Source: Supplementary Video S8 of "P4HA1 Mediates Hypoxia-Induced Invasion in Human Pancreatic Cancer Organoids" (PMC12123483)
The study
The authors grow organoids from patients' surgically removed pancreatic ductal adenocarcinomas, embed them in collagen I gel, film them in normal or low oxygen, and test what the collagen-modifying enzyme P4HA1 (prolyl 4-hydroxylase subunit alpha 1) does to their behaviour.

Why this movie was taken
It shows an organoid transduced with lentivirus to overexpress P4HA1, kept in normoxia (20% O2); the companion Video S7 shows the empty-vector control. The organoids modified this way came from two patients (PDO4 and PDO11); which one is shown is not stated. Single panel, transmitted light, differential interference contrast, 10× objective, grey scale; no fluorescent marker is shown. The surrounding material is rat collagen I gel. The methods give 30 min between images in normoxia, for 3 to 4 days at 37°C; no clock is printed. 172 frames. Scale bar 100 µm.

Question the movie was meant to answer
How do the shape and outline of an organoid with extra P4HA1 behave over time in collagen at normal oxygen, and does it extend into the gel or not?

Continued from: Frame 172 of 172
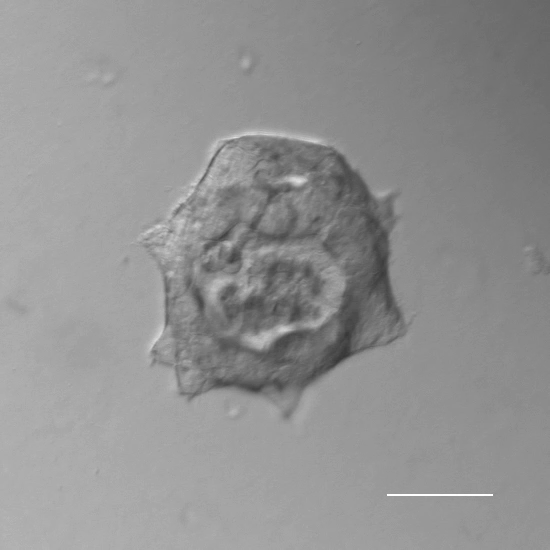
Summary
The organoid is an epithelial cyst of pancreatic cancer cells. Cell junctions, cortical tension and lumen pressure probably kept it smooth, while basal adhesion let it pull on collagen. For the first 4 h its wall and contents turned together, at about 12–14° per hour, so the epithelium was probably crawling collectively; by about 5.5 h this had almost stopped. From about 6.5 to 16 h the cyst's section shrank by a fifth, from roughly 41,000 to 33,000 µm², and lower-wall cells slid toward the flank opposite the fringe, where the wall thickened. Fluid loss and actomyosin contraction both fit.

Between about 13.5 and 18 h it began to extend, at the lower left and the fringe-side corners. By 29 h those corners were joined by a concave border, as expected of tension between grip sites. New corners arose by 40 and 60 h, and tips shortened and re-extended. From about 20 h the organoid also grew, to about 50,000 µm² by 85.5 h. The lumen shrank meanwhile, so the wall's section roughly doubled, which suggests proliferation. At the top, tissue advanced about 40 µm beyond the former concave border. No cell visibly detached.

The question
In normoxia, this P4HA1-overexpressing organoid does extend into the collagen. Its outline is smooth and nearly round in frames 1–9, breaks at two sides by frame 37, is multi-cornered with fine tufts by frame 120, and still carries several pointed, broad-based extensions in frame 172. These reach tens of micrometres at most, and no long strand or detached cell appears, so this is collective protrusion with growth, perhaps early invasion.

In the companion empty-vector organoid (Video S7), the section also shrinks early, the lumen narrows and the wall thickens, so those changes need no extra P4HA1. It then stays near 68,000–74,000 µm² and keeps a mostly rounded outline with a bristly surface, an angular flank and one late pointed extension. Sustained growth and many corners therefore set this organoid apart from that control. But S7 starts about twice as large in section, and another normoxic empty-vector organoid (Video S5) becomes elongated and protrusive early. One organoid per condition cannot show that P4HA1 is the cause; size-matched organoids from both patients would be needed.

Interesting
First, turning stopped and the cyst shrank before it protruded. In other epithelial cysts, cells can switch from rotational to invasive collective migration, with P-cadherin needed and RhoA-driven traction able to restore it (PMC12714399). A similar switch here is a guess: the S7 wall did not visibly turn, yet it also shrank. Labelled nuclei and a lumen dye, with integrin or myosin inhibition, would test it.

Second, the upper wall became roughly 100 µm deep. A bright slit stayed where its outer border had been, about 40 µm inside the new edge, so cells may have bridged a concave stretch and enclosed a pocket. I am fairly sure that tissue was added, less sure of bridging or layering, because tilt could mimic them. Confocal stacks with polarity and division markers would decide.

Third, extensions appeared where bristles had gathered, at the lower left, upper left and flank opposite the fringe. Bristles may be filopodia or collagen bundles that seed grip sites. S7 has a lasting bristly surface with few extensions, so bristles alone are not enough. Collagen reflection imaging with an actin reporter would distinguish them, and labelled new collagen would show whether P4HA1 acts through tumour-made matrix. Extra P4HA1 also raised HIF-1α in normoxic breast epithelial cells (PMC6203834), an alternative worth testing here.

